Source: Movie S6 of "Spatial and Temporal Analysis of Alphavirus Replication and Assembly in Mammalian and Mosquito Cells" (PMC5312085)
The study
The authors use live imaging of fluorescently tagged Sindbis virus, together with electron microscopy, to compare how this mosquito-borne virus replicates and assembles in hamster (BHK) cells and in mosquito cells.

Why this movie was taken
It looks at a late stage of acute infection in mosquito cells. C6/36 cells (Aedes albopictus) were infected with virus carrying mCherry fused to the envelope glycoprotein E2 and filmed live at 24 h after infection. Red is mCherry-E2, which is built into virus particles and is also present on cell membranes and vesicles that carry the glycoprotein; grey is the transmitted-light (DIC) image of the cells. It is a single merged panel, confocal, 60x objective, with mosquito cells kept at 30°C. The printed clock runs from about 2 s to 4 min 14 s, about 1 s per frame. Scale bar 10 µm. The authors added green arrows at large red vesicles in and beside the central cell, and magenta arrows in the area of thin filopodial extensions outside it.

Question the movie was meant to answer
Late in infection of mosquito cells, where is the E2-labelled material, and does it move or change position over a few minutes?

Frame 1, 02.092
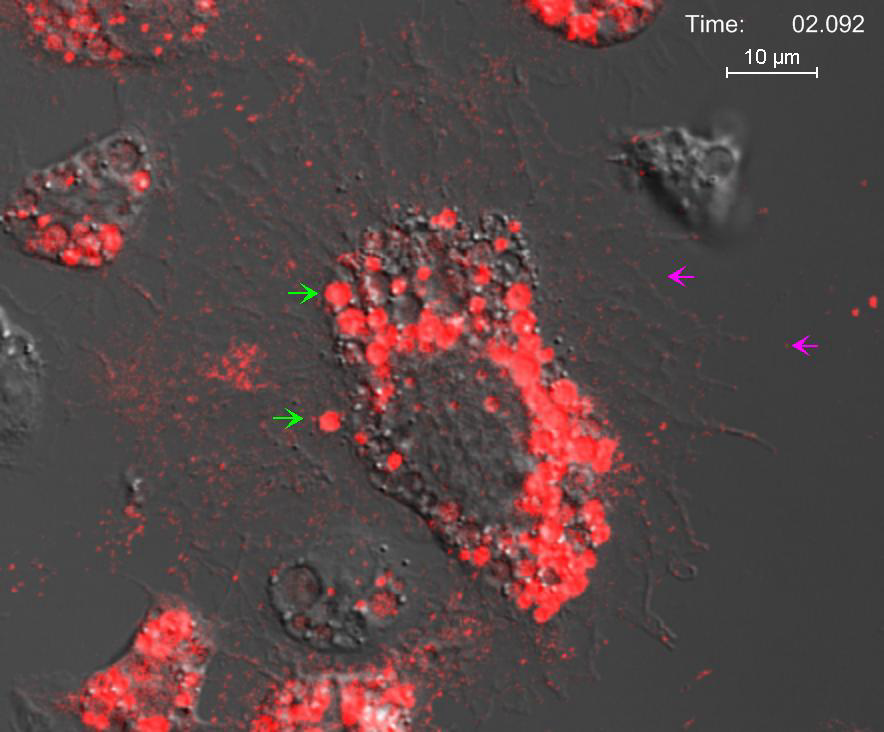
The central mosquito cell is heavily loaded with Sindbis glycoprotein, most of it held in large internal vesicles. In alphavirus infection generally, E2 is made in the ER with its partner E1, matures through the Golgi and reaches membranes where nucleocapsids bud. Mosquito cells bud virus at the plasma membrane and also hold virions in internal vesicles; a review leaves open whether those were budded there or endocytosed (PMC5850396). They often survive to become persistently infected.

Here mCherry-E2 fills round compartments up to roughly 2–3 µm across, crowded around a smoother, E2-poor central region that is probably the nucleus and massed along one flank. Many look filled rather than rimmed, which fits a lumen packed with virus or glycoprotein-bearing membrane. Lysosomal build-up is also possible, since mCherry resists acid, and the tag cannot separate virions from free E2. Other vacuoles carry little E2, so the compartments are not equivalent.

Around this thick centre the cell appears to spread as a broad thin skirt, ridged in transmitted light and fringed with filopodia. Fine E2 puncta follow the skirt and largely stop at its fringe, so most probably sit on or in cell membrane; some could be virions. The loaded vesicle beside the thick centre lies about 20 µm inside the skirt's edge, so it is probably in the thin cytoplasm rather than released. Neighbouring cells range from packed to nearly E2-free, so infection is uneven.

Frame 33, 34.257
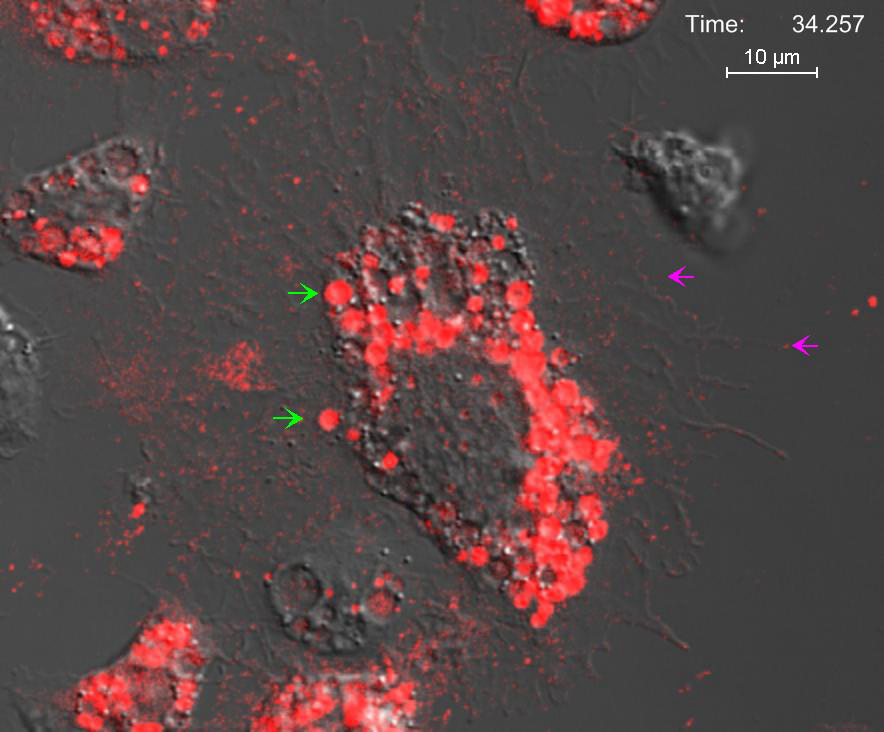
The central cell is holding its packed E2-loaded vesicles almost stationary: over about 32 s the large ones keep their neighbours, and both marked vesicles move much less than their own diameter. Directed motor transport typically covers a micrometre or more within seconds, so these compartments are probably too large and crowded to be hauled, or are anchored storage or degradative organelles rather than carriers heading for the surface. The one clear vesicle movement is at the margin of the thick centre, where a small E2 vesicle creeps about 0.9 µm outward and closes its gap to the outlying marked vesicle from about 3.8 to 3.1 µm. The outlier itself stays put, which argues against its floating free.

A small E2 vesicle over the presumed nucleus fades late in the interval, most likely by leaving the focal plane, since nearby texture changes too.

The periphery is livelier. Two filopodia on the E2-rich side end roughly 1–1.5 µm farther out, by growth or bending, and a third, fainter one comes into view pointing toward the E2 punctum at the outer marked site. A bright E2 bead sits partway along the longest filopodium for about 18 s, then fades, and by the end a bead lies near its tip. At one frame per second I cannot tell whether this is one bead moving outward or two, but it shows E2 on the filopodium itself.

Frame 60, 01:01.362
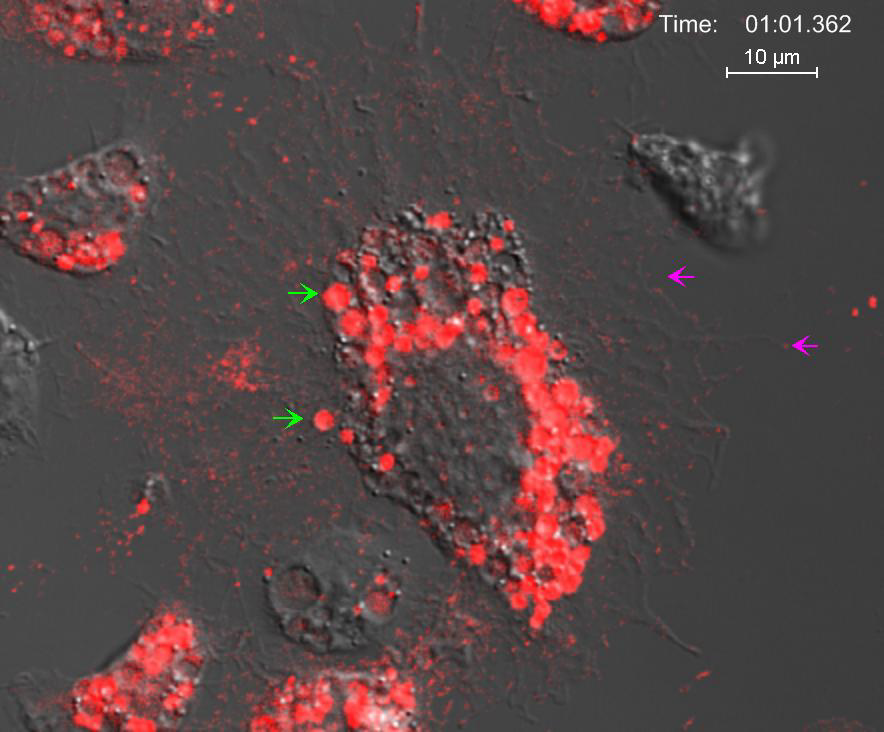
The central cell still holds its E2-loaded vesicles in place, even as filopodia and a neighbouring cell change shape around it. The large vesicles keep the same neighbours and shift by well under a micrometre. The outlying vesicle creeps about 0.6 µm outward, with one brief return on the way, and the two E2 vesicles nearest it shift the same way by about 0.7 and 0.4 µm, while isolated spots far from the cell stay fixed. That shared drift suggests it is mechanically coupled to the cell margin, probably inside the thin skirt.

The thin filopodium on the E2-rich side now reaches the E2 punctum at the outer marked site and ends there for the rest of the interval. The punctum does not move on contact, so it is probably attached to the substrate. In other alphavirus-infected cells, virions have been seen associated with filopodia (PMC4690852), but this movie cannot say whether the filopodium deposited this one or merely meets it.

A longer filopodium, earlier reaching straight out, now appears sharply bent, with its outer part turned back; bending is therefore a major source of filopodial tip movement. The nearby E2-poor cell also pushes its far edge outward by about 2 µm, probably through cortical actin remodelling, although that edge is partly out of focus. I see no traceable directed transport of E2 along the filopodia.

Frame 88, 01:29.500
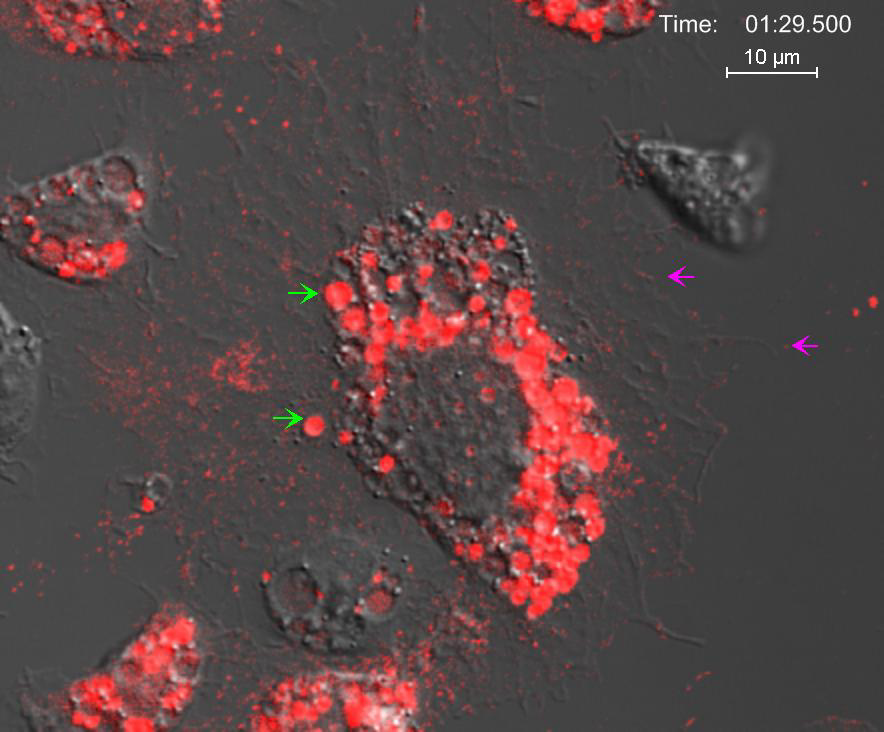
The central cell is now letting its outlying E2-loaded vesicle drift away from the thick centre, while the packed vesicles inside stay in place. The outlier creeps about 1.3 µm farther out, gradually and in one overall direction, whereas the two E2 vesicles nearest it barely move, so its gap from the closer one widens from about 3 to 3.7 µm. This weakens my earlier reading of shared margin drift: the vesicle has some independent mobility. At roughly 0.05 µm/s it is far slower than typical motor runs, so it is probably carried by slow membrane or actin movement within the thin skirt; the movie cannot tell which.

The patch of fine E2 puncta beyond it, still within the skirt, flickers in detail but keeps its place and shows no directed change. It is therefore probably fixed to the substrate or to the attached underside of the cell, not carried by whatever moves the outlier.

The filopodium that touched the marked E2 punctum loses contact after about 1:15, curls aside and ends roughly 1.5 µm short, leaving the punctum behind. Other filopodia keep bending and shifting by about a micrometre, and the E2-poor neighbour's pointed end shows more short projections. Peripheral shape change therefore continues without visible bulk export of the internal E2 store.

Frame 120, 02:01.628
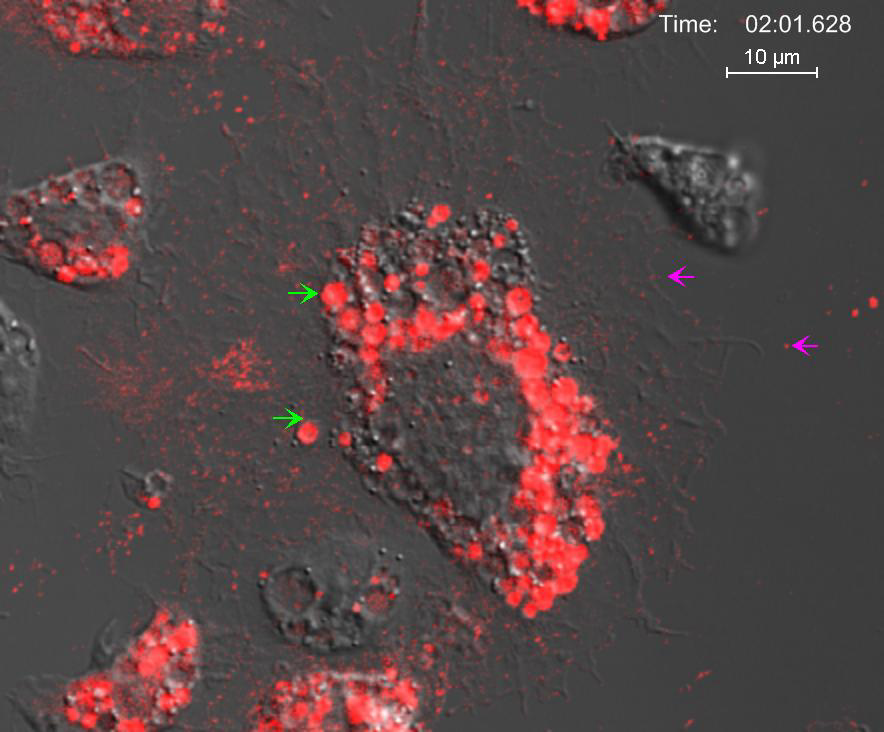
The central cell still keeps its main E2 store in place while its outlying vesicle goes on creeping away, about 1 µm in 32 s. The vesicle moves unevenly, pausing mid-interval, and its gap from the nearest E2 vesicle widens only from about 3.7 to 4.1 µm. Slow, intermittent movement along one general course fits a membrane or actin carrier, or a pulled tether, better than free diffusion. The other marked vesicle shifts about 0.4 µm outward with its neighbours, so that stretch of margin is probably bulging slightly rather than transporting a single vesicle.

On the E2-rich side, the filopodium beside the outer marked site now ends in an inward hook, and a lower one ends about 2 µm nearer the cell. Bending, retraction or tilting out of focus could each do this. A faint E2 punctum stays beyond the hooked tip, so it may be stuck to the substrate rather than carried by that filopodium. The E2-poor neighbour also rounds its notched far edge, probably through cortical remodelling.

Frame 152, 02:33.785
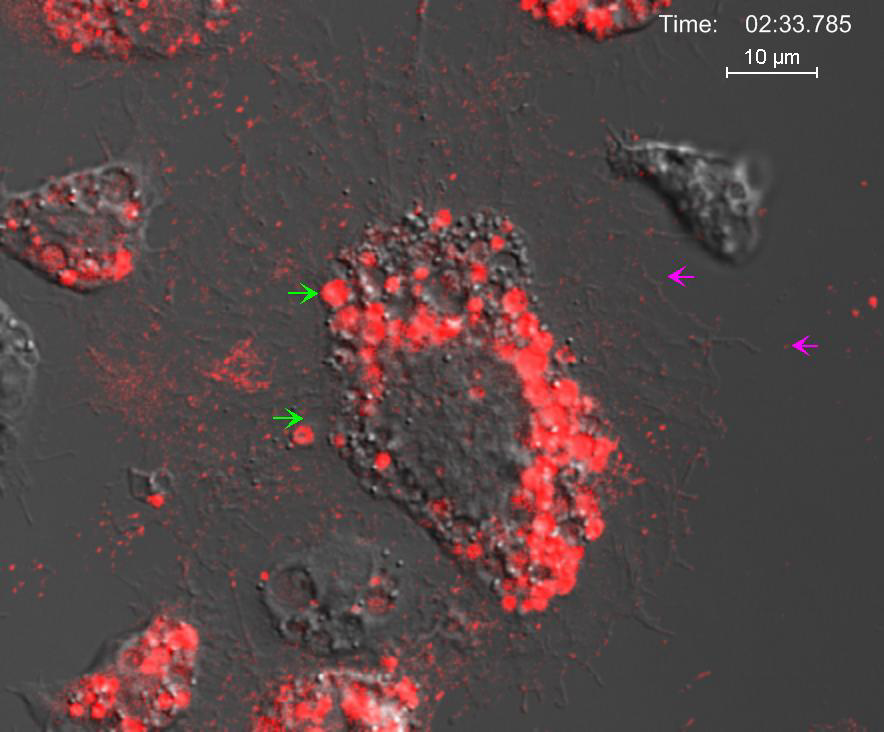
The central cell keeps its E2 store in place, and its outlying vesicle has slowed: it creeps only about 0.5 µm in 32 s, roughly half the previous rate. The nearest E2 vesicle shifts outward by a similar amount, so the gap stays near 4 µm instead of widening. Whatever pulls or carries the outlier is therefore intermittent, and a shared margin movement again becomes plausible.

Over the last few seconds the outlier shows an E2-rich rim around a dimmer centre. The skirt and its filopodia do not become sharper together at that moment, so a focal shift of the whole field is not evident; a small change in the vesicle's own height or tilt, or uneven contents, could do it. The rim suggests that this vesicle may carry E2 in or along its limiting membrane, so my "filled lumen" reading should not be applied to every vesicle.

The hooked filopodium now looks straighter, still ending well short of the E2 punctum. The punctum stays in place and remains visible, consistent with substrate attachment. The E2-poor neighbour's lower tip reaches about 1 µm farther, by extension or by coming into focus.

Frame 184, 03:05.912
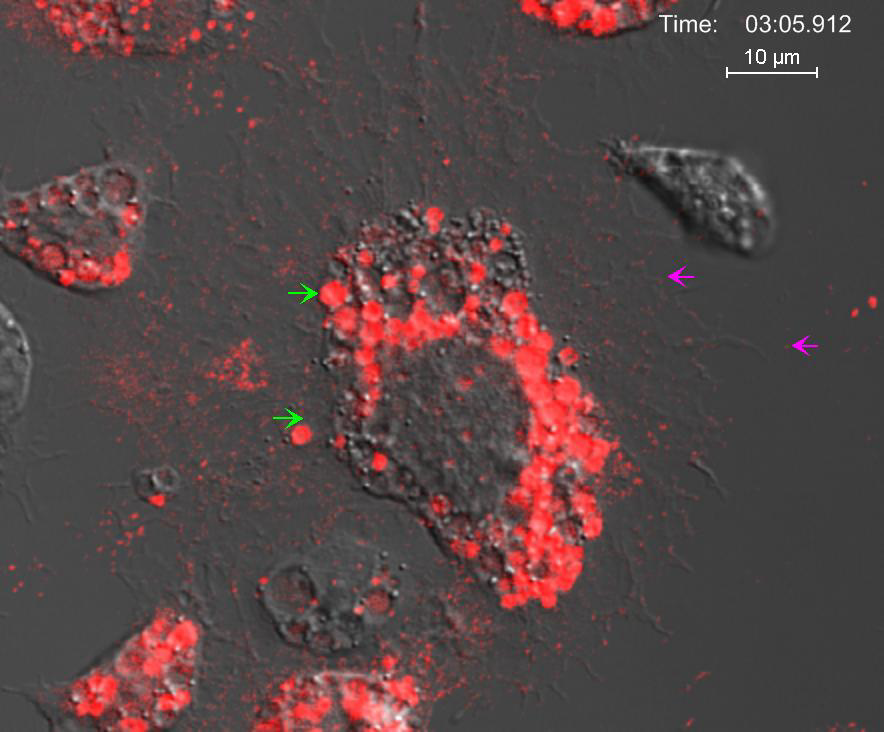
The central cell still holds its E2 store in place, and its outlying vesicle has nearly stopped, ending only about 0.3 µm farther out after 32 s: it slips slightly back, then regains the ground and creeps on. Its outward movement is therefore intermittent, more like occasional pulling or membrane movement than sustained export.

The outlier's dim centre fills in again within about 5 s, dims weakly once more, and is filled by the end, without obvious swelling. Such reversals make emptying unlikely and favour small changes in the vesicle's height or tilt, so the rim seen before is only weak evidence for E2 being membrane-bound.

A loaded vesicle at the margin of the thick centre, well away from the outlier, moves about 1 µm sideways, so vesicles at the margin have a little more freedom than those packed along the flank.

The E2-poor neighbour changes most: it loses its notch and pointed lower end and becomes a smooth teardrop, its far side pushing out by 1–2 µm. Cortical actin relaxation or refilling with cytoplasm could do this. The filopodium near the outer marked site now curves gently, and bulk E2 release remains unseen.

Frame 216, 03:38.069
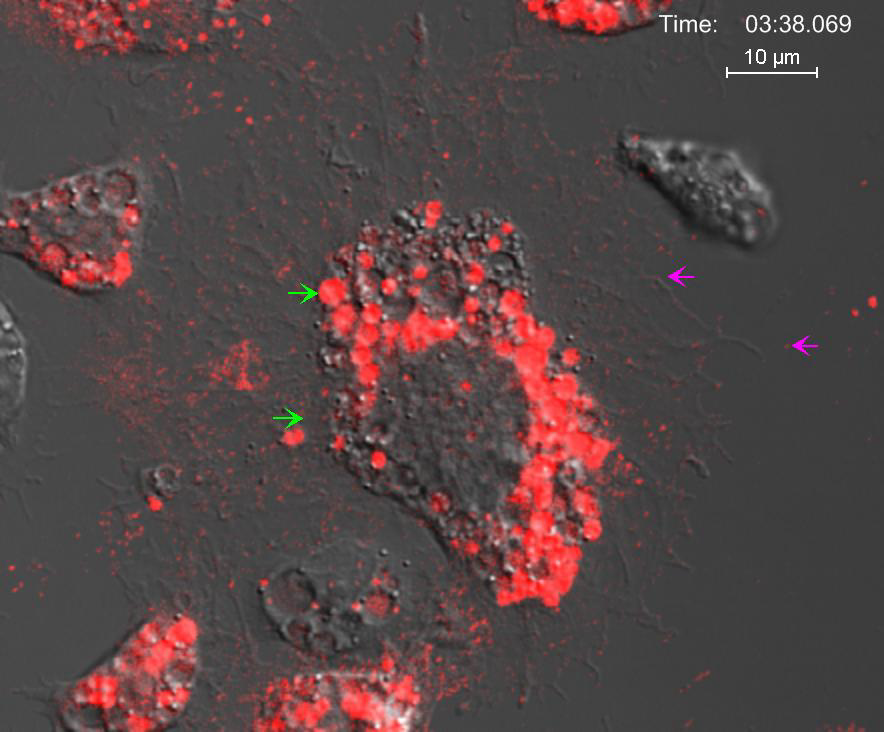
The central cell's outlying E2-loaded vesicle creeps outward again while the packed internal store stays in place. It moves about 0.8 µm in 32 s, most of it between roughly 5 and 25 s into the interval, then levels off. The nearest E2 vesicle barely follows, so the gap between them widens from about 4.4 to 5 µm. Repeated pauses along one general course, away from the thick centre, probably reflect intermittent pulling by membrane or actin within the thin skirt. Shared margin drift now fits less well.

A second, small E2 vesicle shows briefly at the margin of the thick centre beside the outlier. It appears at about 3:23, is brightest a few seconds later, and has almost faded by the end without travelling away. Appearing and fading on the spot fits a vesicle bobbing through the focal plane better than delivery or release.

The E2-poor neighbour looks angular rather than teardrop-shaped at the end. The filopodium near the marked site keeps its gentle curve. The E2 puncta patch in the skirt keeps its place, and the main store shows no bulk release.

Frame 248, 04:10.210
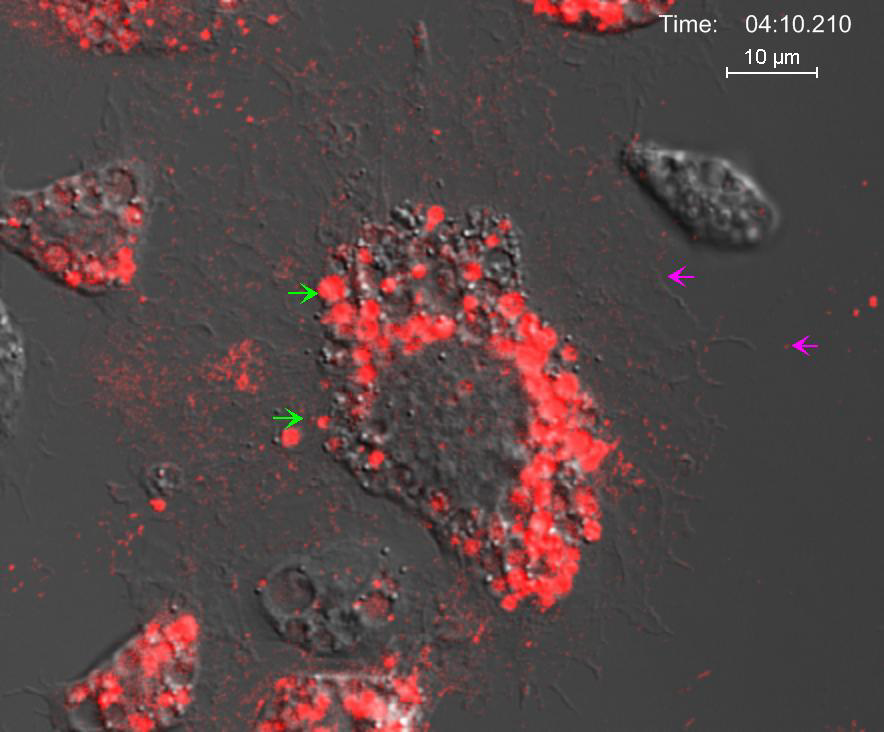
The central cell's small E2 vesicle at the margin beside the outlier comes back into view, while the main internal store stays put. This vesicle, about 1 µm across, is nearly invisible at first, reappears within 10–12 s close to where it was seen about 3:23, and brightens. It then drifts about 0.7 µm outward and along the margin. The nearest margin vesicle is still visible when it returns, so the two are distinct. With no track from the cell interior, and a second appearance in the same place, it most likely moves up and down through the focal plane; secretion is not shown.

Other vesicles change in ways that also fit small shifts in height: the spot over the presumed nucleus becomes a ring and the nearest margin vesicle dims. The outlier slows again, creeping about 0.4 µm, as stop-and-go movement predicts.

The E2-poor neighbour rounds back into a teardrop, while the filopodium near the outer marked site largely keeps its curve. Over four minutes, E2 has stayed mostly in anchored internal vesicles, with slow movement limited to margin and skirt vesicles and no bulk release.

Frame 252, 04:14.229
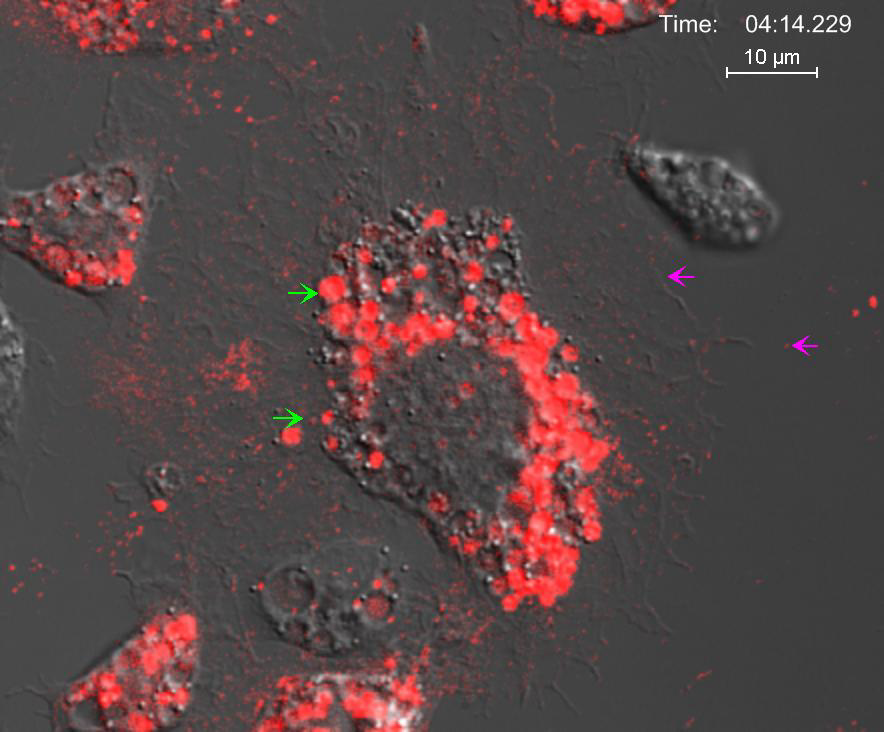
The central cell's E2 store stays in place over these last four seconds, and the one clear movement is small and inward. The little E2 vesicle at the margin beside the outlier shifts about 0.5 µm back toward the thick centre and slightly along the margin, mostly in the second half of the interval. The outlier barely moves, so the two vesicles are not rigidly linked. My last note had the small vesicle shifting outward; its reversal suggests local jostling, or brief pulling by cytoskeleton or membrane, rather than committed export.

Another faint E2 spot farther up the same margin, already present at the start of the interval, brightens without a track leading to it, probably a vesicle moving through focus. The marked filopodial region and the punctum beyond it show no clear displacement.

Late in infection, then, this movie shows E2 held mainly in nearly stationary internal vesicles, with finer E2 over a thin filopodia-fringed skirt and limited movement at the margins. It cannot show whether those vesicles hold finished virions, nor exclude release of individual particles too faint to follow.

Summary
Late in Sindbis infection, this mosquito cell keeps most of its mCherry-E2 in large, crowded vesicles along one flank and around the presumed nucleus. Around this thick centre lies a thin skirt, probably the cell's own spread margin, dusted with fine E2 puncta and fringed with filopodia. In alphavirus infections generally, E2 passes through the ER and Golgi to budding membranes; in C6/36 cells, large E2-filled vacuoles are reported to contain internally budded virions (PMC8399458), although endocytosed virus has also been proposed (PMC5850396). Here the store looks more like a depot than traffic: from 0:02 to 4:14 its vesicles largely keep their neighbours.

The exception is an outlying vesicle in the skirt, which creeps about 4.6 µm outward yet remains some 20 µm inside the skirt's edge. It starts slowly, moves fastest from about 1:01 to 2:01, nearly stops between 2:33 and 3:06, resumes before 3:38, then slows. This stop-and-go course probably reflects intermittent pulling by membrane or actin. A small E2 vesicle at the margin appears near 3:23, fades by 3:38 and returns, probably by moving through focus; it shifts inward by 4:14.

Meanwhile one filopodium reaches a fixed E2 punctum by about 0:40, loses contact after about 1:15 and leaves it behind. Other filopodia bend and shift, and an E2-poor neighbour repeatedly reshapes, ending as a teardrop. Focus may contribute to these shape changes.

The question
The movie answers this largely. Location is clear: E2 lies mainly in large internal vesicles, with fine puncta over the thin skirt and on filopodia. The frames at 0:02, 2:33 and 4:14 show the internal store holding position, apart from local shifts of about a micrometre. The frames at 0:02, 1:01, 2:33 and 3:38 show the outlier moving outward, so E2 vesicles are not all immobile. The punctum at the outer marked site does not move, even when a filopodium touches it at 1:01; most other filopodial puncta are too faint to track. I saw no bulk release. Single-virion release and virion content remain unresolved, and the skirt makes the outlier's being inside the cell likely but not proven.

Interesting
1. An E2-bearing neighbour, on the outlier's side, shifts about 2–3 µm between 0:02 and 2:33, its E2 vesicles moving with it. The load may travel passively with the cell body. I am fairly sure of the shift, less of its cause. Tracking vesicles against a membrane marker, with and without actin inhibition, would test it.

2. A patch of fine E2 puncta beyond the outlier stays fixed within about 0.1 µm for four minutes, while vesicles in the same skirt creep by micrometres. It may be E2 on membrane attached to the substrate, or virus stuck beneath the cell. I am confident that it is fixed, not of its nature; a membrane dye, bleaching recovery and correlative electron microscopy would distinguish these.

3. Heavily loaded vesicles coexist with E2-poor vacuoles inside one cell. In the study's companion LysoTracker movie of mosquito cells, roughly half of the E2 area in large vesicles overlaps the acid dye, so some of the stores here may be endolysosomal. The difference is clear, its meaning uncertain. LysoTracker plus a capsid label in this same cell, followed by electron microscopy, could identify which contain virions.

